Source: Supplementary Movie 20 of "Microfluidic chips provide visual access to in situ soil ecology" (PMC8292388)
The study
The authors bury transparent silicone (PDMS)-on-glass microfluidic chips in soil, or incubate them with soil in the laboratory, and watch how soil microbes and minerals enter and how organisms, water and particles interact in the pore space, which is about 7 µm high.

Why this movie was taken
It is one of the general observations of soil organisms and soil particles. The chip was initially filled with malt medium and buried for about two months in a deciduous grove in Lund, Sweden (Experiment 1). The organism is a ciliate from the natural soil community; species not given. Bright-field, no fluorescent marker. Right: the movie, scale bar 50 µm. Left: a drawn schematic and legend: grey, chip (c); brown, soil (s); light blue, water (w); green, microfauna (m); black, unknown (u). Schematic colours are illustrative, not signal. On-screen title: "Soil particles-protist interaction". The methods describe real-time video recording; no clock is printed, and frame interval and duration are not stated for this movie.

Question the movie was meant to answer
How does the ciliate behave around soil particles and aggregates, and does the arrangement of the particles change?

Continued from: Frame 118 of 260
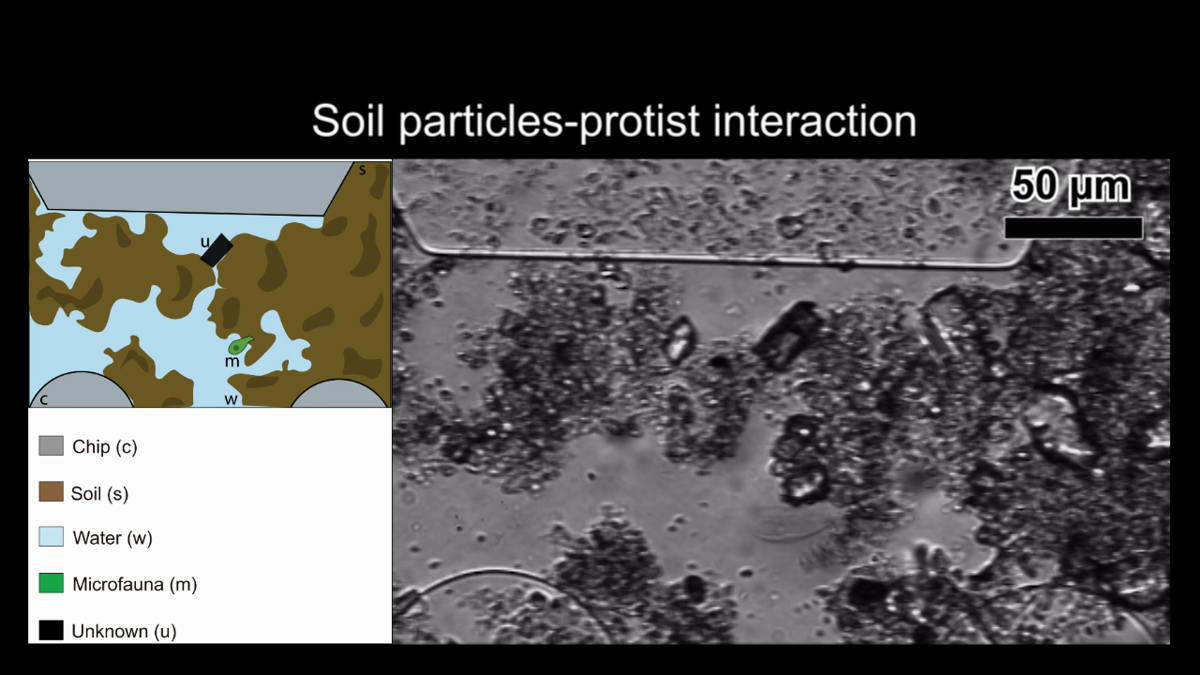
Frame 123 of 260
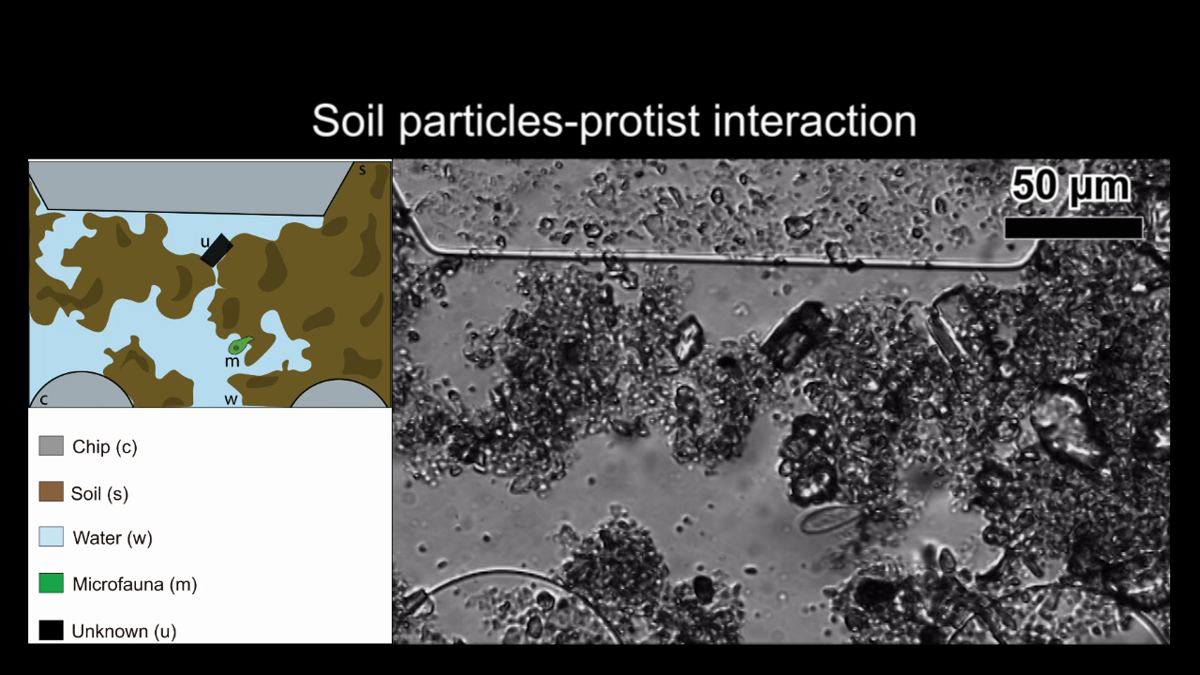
The ciliate has stopped its run across open water and is now holding against the soil, just below the rounded cluster. After advancing roughly 10 µm relative to the grains, its tapered end meets the fringe of loose particles. Slowing at contact fits a cell switching from swimming to probing a surface, perhaps for bacteria, but no mouth, cilia or feeding can be seen.

As the cell stops, it sharpens into a smooth, transparent teardrop about 22 µm long and 8–9 µm wide. Blur had exaggerated the earlier 30 µm, and its apparent ridges do not persist, so I no longer read them as ciliary rows.

The thin tongue of grains beside it stays soft and obliquely streaked while neighbouring soil sharpens, and a dark grain at its base now sits about 4 µm from where it lay before the cell came. The cell's passage or ciliary currents have therefore probably pushed or lifted these grains. The rounded cluster and main aggregate remain unmoved.

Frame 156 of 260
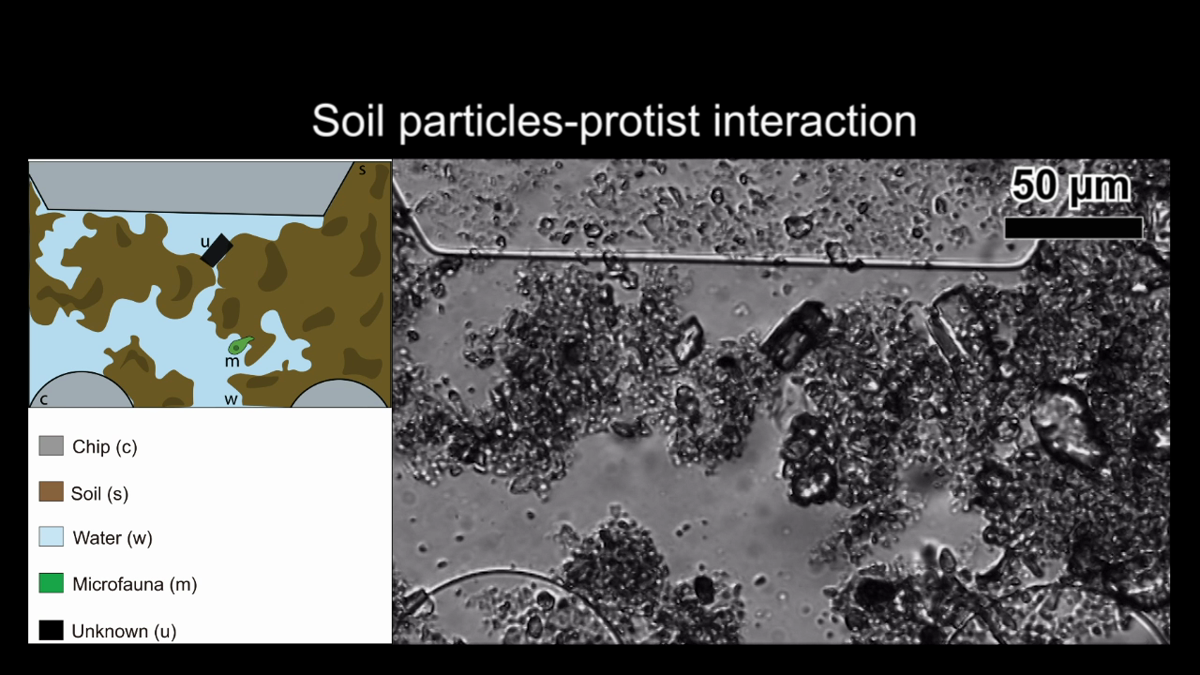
The ciliate probes a crevice, backs out and dashes to another, handling the loose soil on the way. Its tapered end first wedges between the rounded cluster and the fringe tongue of grains. The cell then slides back out, looking broader and fainter as it turns or deforms, and darts off too fast to resolve. A pale, flexible outline soon passes beside the rounded cluster, enters the narrow gap below the dark block, roughly 50 µm away, and stays there squeezed among the particles. It is very probably the same cell, now trying a gap it had not visibly entered before. Alternating runs and stops in crevices suits foraging on bacteria, though no feeding is visible.

The tongue bends and blurs during contact, then sharpens with its base grain within about 1 µm of its old position, still attached, so it is pliable; sticky polymers could tether it. As the cell leaves, a small particle in open water turns and shifts a few micrometres without visible contact, suggesting that swimming stirs the water. Small grains in the gap also shift, while the large cluster and block hold firm.

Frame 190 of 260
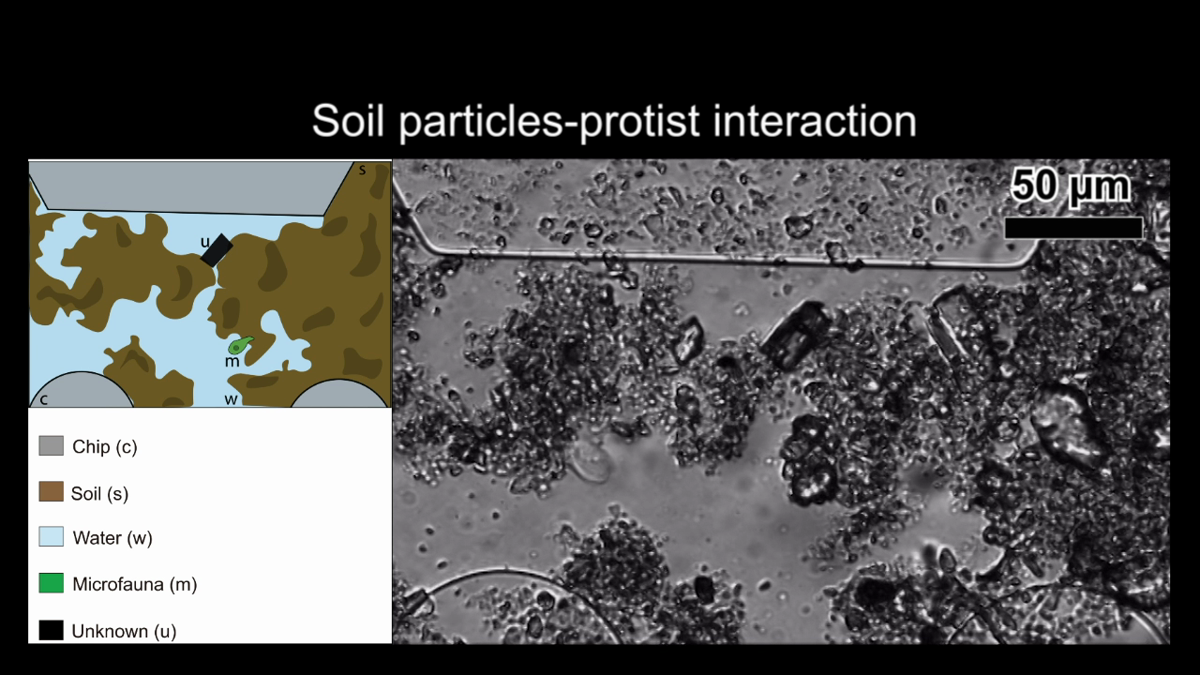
The ciliate leaves one crevice, crosses open water and starts probing another, clearing small loose particles along its path. Its thin, curved margin first slides out of the gap below the dark block, past the rounded cluster. It then sweeps by the pillar-side clump and turns back to the main aggregate, a blurred run of roughly 85–90 µm probably driven by ciliary beating. On slowing, it sharpens into a smooth oval about 20 µm long, close to its earlier size, then pivots and shortens with its narrower end against the grains. This repeats the run-and-probe pattern and suits foraging, though no feeding is resolved.

The few small dark particles resting in open water beside the pillar-side clump disappear from that spot as the cell passes over it, and do not return. The cell probably swept them away, by contact or in its flow; it may have carried or swallowed them, but neither is visible. The larger soil structures stay in place, so its effect still falls on loose particles.

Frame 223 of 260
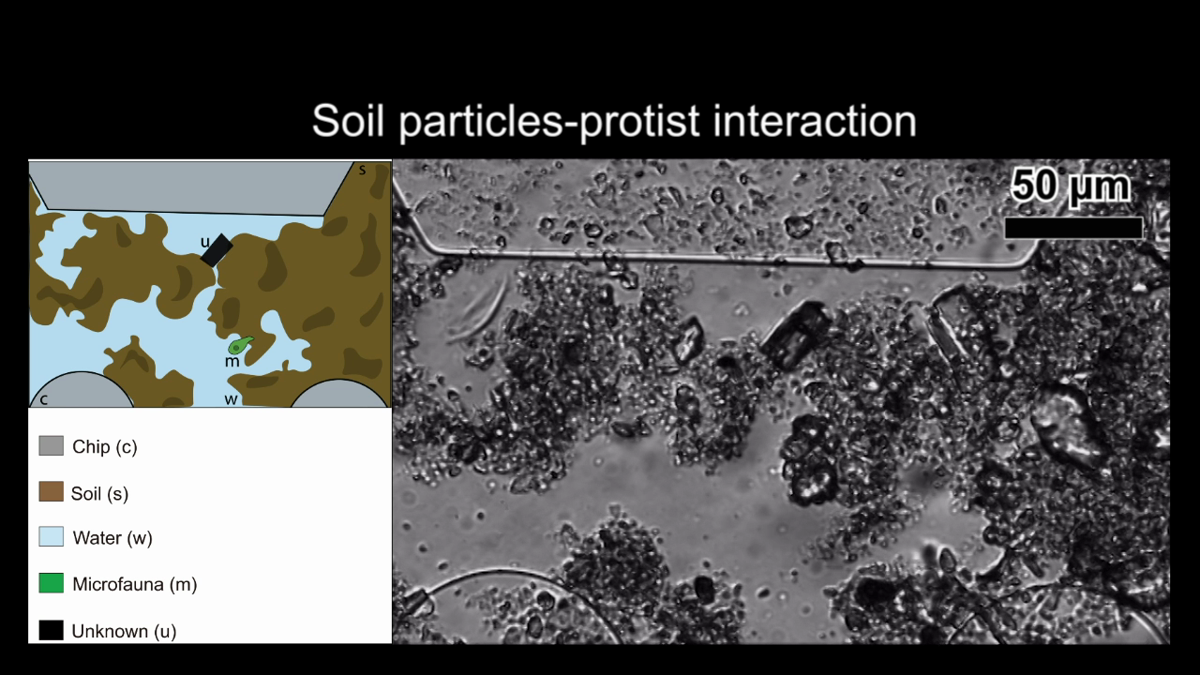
The ciliate keeps patrolling the aggregate's surface in short runs and stops. It leaves its contact point, glides about 40 µm along the lower margin of the main aggregate, and briefly holds there as a smooth oval with one end against the grains. It then runs on as a faint, blurred outline and passes out of view. Following an edge and pausing to probe it suits a grazer searching for bacteria, though no feeding is visible.

After a gap, a thin curved outline, stretched to about 30 µm by motion, enters the water pocket on the aggregate's opposite side, near the chip wall. It is probably the same cell, having gone around the soil outside the view, but a second ciliate is possible.

A few tiny pale particles appear in the water along the grazed margin, perhaps loosened by the cell or its flow. In the pocket, the small projecting cluster of grains changes its arrangement as the cell passes, so it was probably nudged. The main aggregate stays intact.

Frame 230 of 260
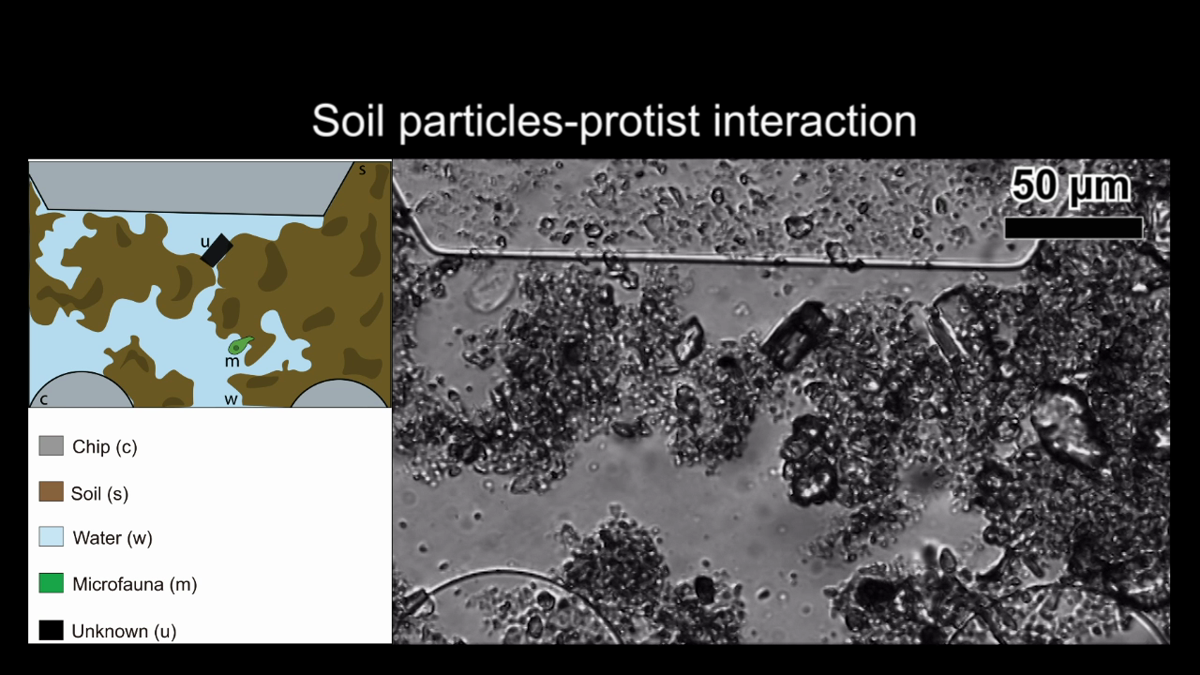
The ciliate ends its run and settles into the sheltered corner where the chip wall meets the main aggregate. It slides only about 10 µm further, and then its outline changes almost in place: the narrow, curved body about 23 µm long becomes a rounded oval roughly 17 by 15 µm. The change falls between two successive images, so its speed cannot be followed. The cell is probably contracting or spreading against the surfaces. A rigid body 15 µm wide could hardly roll from edge to face under a ceiling about 7 µm high, although a partial turn may contribute. Earlier, the cell beside the angular grains rounded up to a similar size, which supports its being the same individual.

Faint texture shows within the cell's outline, possibly cytoplasm with vacuoles, but some dots belong to debris already lying there before the cell arrived; no organelle, mouth or feeding can be identified. Holding here fits another probing stop.

As the cell clears the projecting cluster, a tiny particle appears at its outer edge, either nudged out or simply uncovered. After that the cluster stays still, so soil disturbance stops when the cell stops swimming past it. The main aggregate is unchanged.

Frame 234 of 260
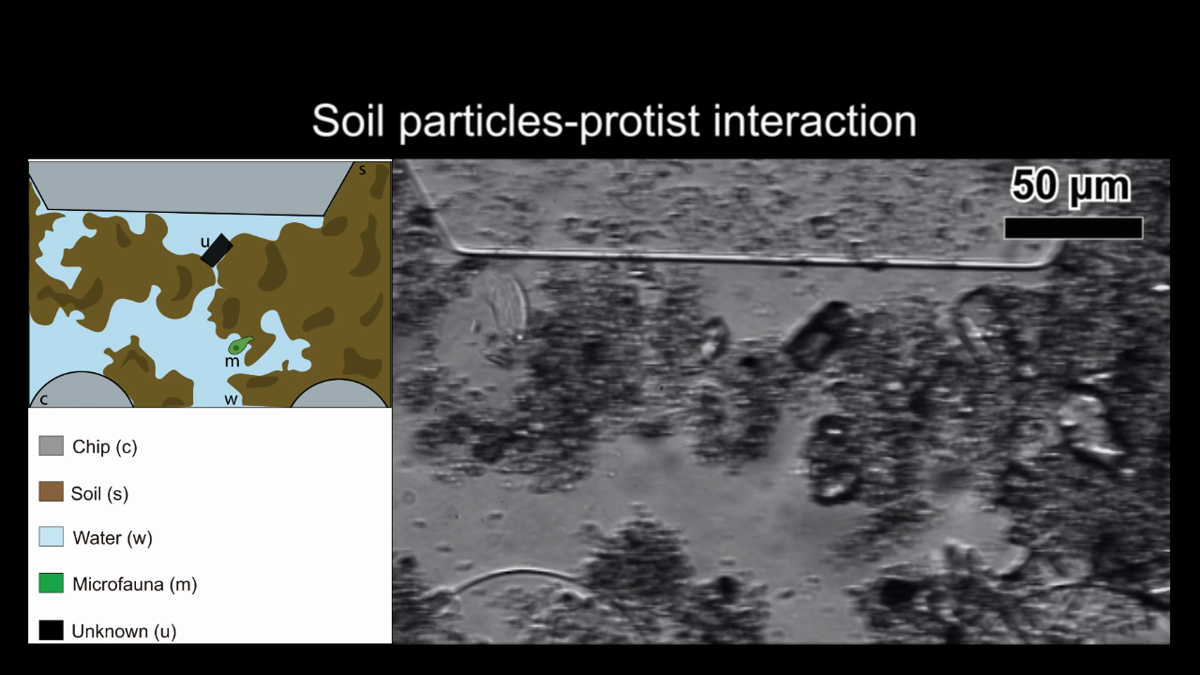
The ciliate ends its pause in the corner by the chip wall and heads back into the water pocket. It first stays a rounded oval while the chip starts moving, then abruptly appears as a curved body about 20 µm long, directed away from the wall toward the projecting cluster of grains. Its centre moves roughly 7 µm from the wall. This is at right angles to the chip's sideways smear, so the cell must have moved itself. Ciliary beating probably drives the restart; the sideways smear hides the cell's true width, so whether it has narrowed cannot be told.

The far end of the cell now lies near the projecting cluster, whose small dark grains look slightly displaced along the cell's path. It may be pushing them again, but blur hides any contact. Elsewhere the dark block, rounded cluster and fringe tongue shift together with the wall, so the larger aggregates show no rearrangement. The faint lines along the body could be surface ridges or blur.

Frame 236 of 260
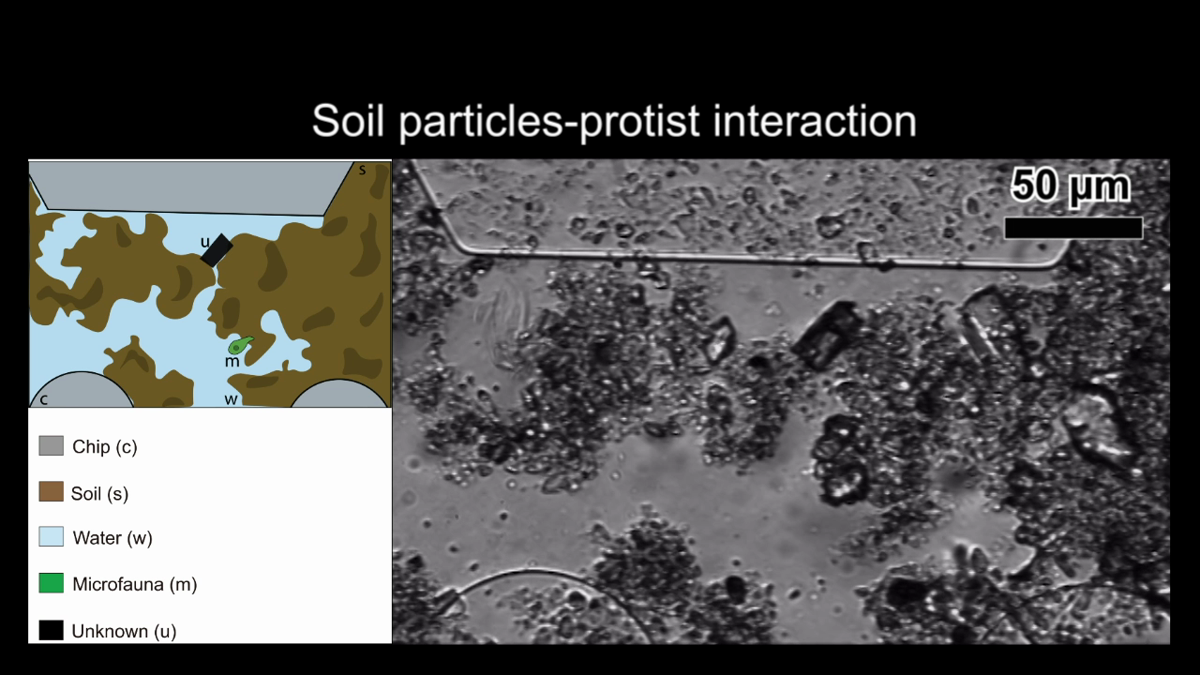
The ciliate is still moving through the water pocket under its own power, roughly another 7–8 µm away from the wall, and its leading end now overlies the projecting cluster. The chip's slide has slowed and the grains around the pocket are much sharper, yet the cell remains a faint set of curved, roughly parallel lines spread over many micrometres. The remaining chip motion is too small for that, so the cell must be swimming or turning within the exposure. The lines may be surface ridges, or repeated images of a moving cell edge; similar lines vanished when the cell paused earlier, which favours the second reading.

The small dark grains of the projecting cluster, visible just beyond the cell a moment ago, can no longer be made out there. The cell has probably pushed them aside, though it may simply be lying over or under them.

The larger soil structure has again come through unchanged: the dark block, rounded cluster and attached tongue of grains keep their arrangement. The ciliate's effect remains local, falling on loose grains within its reach.

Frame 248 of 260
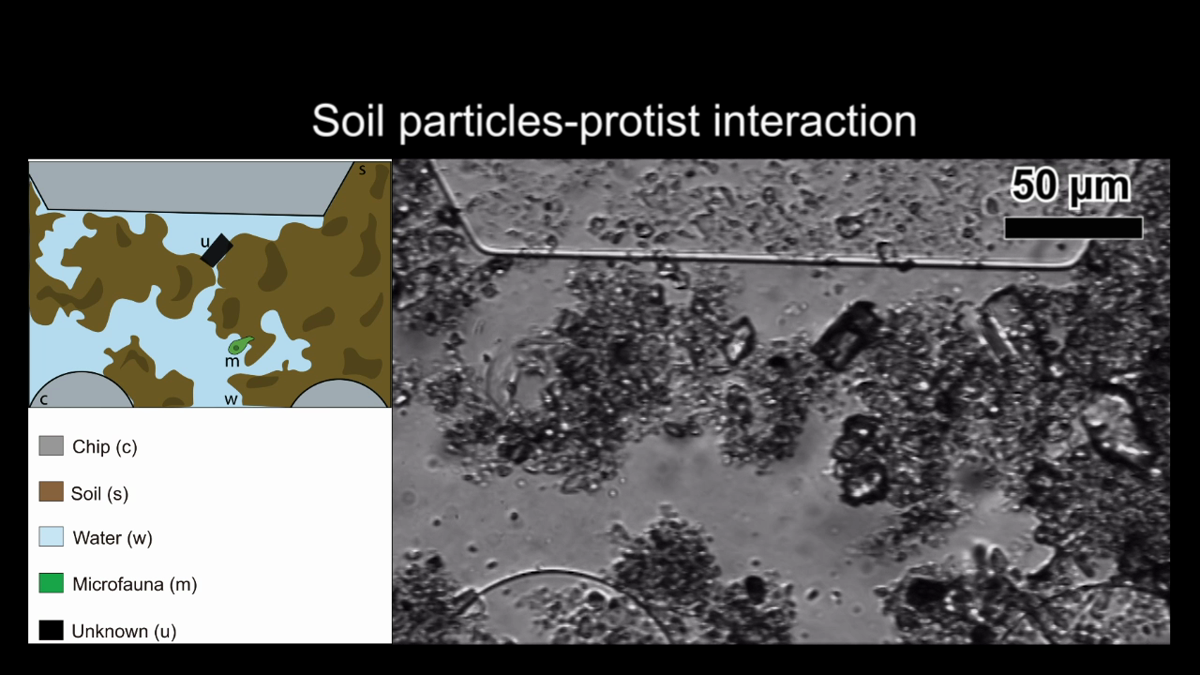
The ciliate swims past the projecting cluster and into the inner recess of the water pocket, where it stops against the grains and moves several of them. Relative to the soil it travels about 20 µm, nearly all early in the interval, and then stays there as it turns or bends, probably probing the recess. Its blurred body gives way to clearer curved margins, then to a slim outline nearly 20 µm long with a bright edge. The many parallel lines fade once it slows, which again favours repeated images of a moving edge over surface ridges.

The grains it reaches are loose. As the cell slides by, the projecting cluster turns over into a different arrangement. An oval dark grain comes off the recess margin by about 3–4 µm and ends at the cell's edge, and a smaller grain is carried roughly 8–9 µm along the other side of the cell. Pushing by the body and drag from its ciliary flow could both do this.

This is another short run ending at a surface, consistent with a search for bacteria, though no feeding is visible. The dark block, rounded cluster and fringe tongue keep their arrangement, and the late common sideways shift and smear is the chip moving again.

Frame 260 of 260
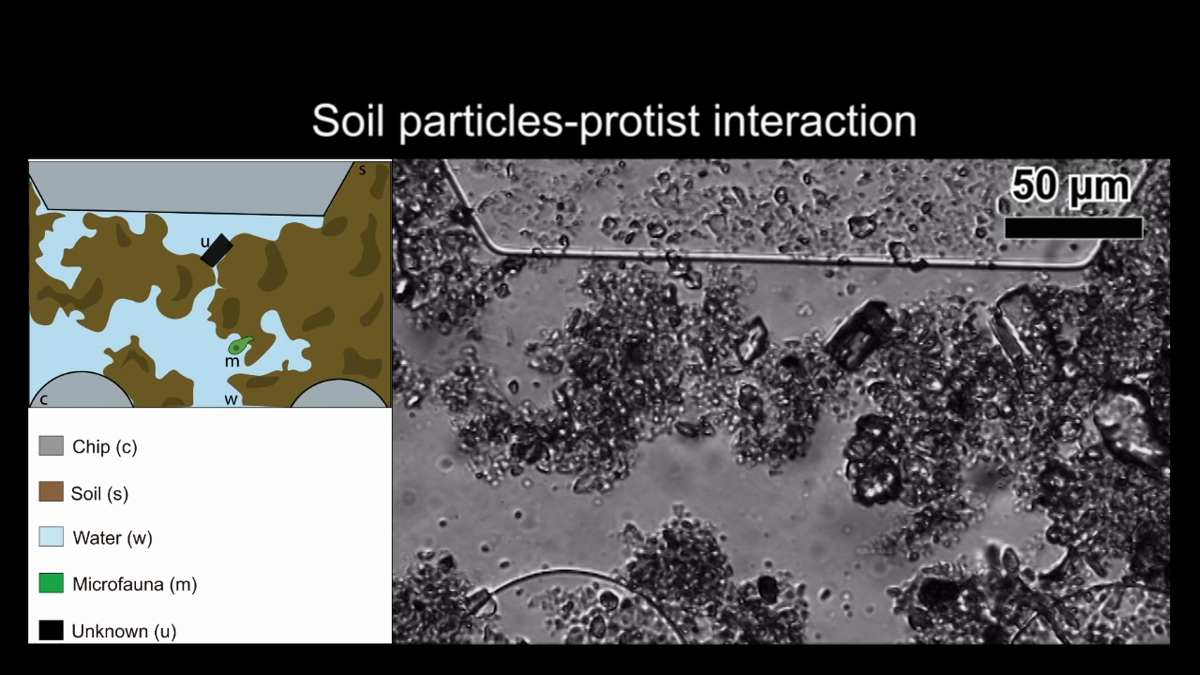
The ciliate keeps working inside the recess and then leaves it abruptly, most likely in a quick run. For most of the interval it stays in contact with the grains, changing from a stretched crescent to a compact, rounded oval, so the cell is probably turning or bending against the wall of grains. The projecting cluster shifts again beside it, and the oval dark grain rests against its margin. From one distinct image to the next the outline is gone and clear water fills the recess, with that dark grain now standing free of the margin. Small particles at the pocket's open side, away from the aggregate, are displaced and streaked at the same moment, which fits a fast exit that way better than slow burrowing, though the cell itself is not caught leaving.

The soil sharpens into the same framework: the dark block, rounded cluster, large lobes and attached tongue of grains all remain. Over the movie, the ciliate alternates runs with probing stops and turns or sweeps away loose particles, without breaking up aggregates. Foraging on bacteria would explain this, but no feeding was seen, and one short recording cannot show whether repeated visits reshape the pores.

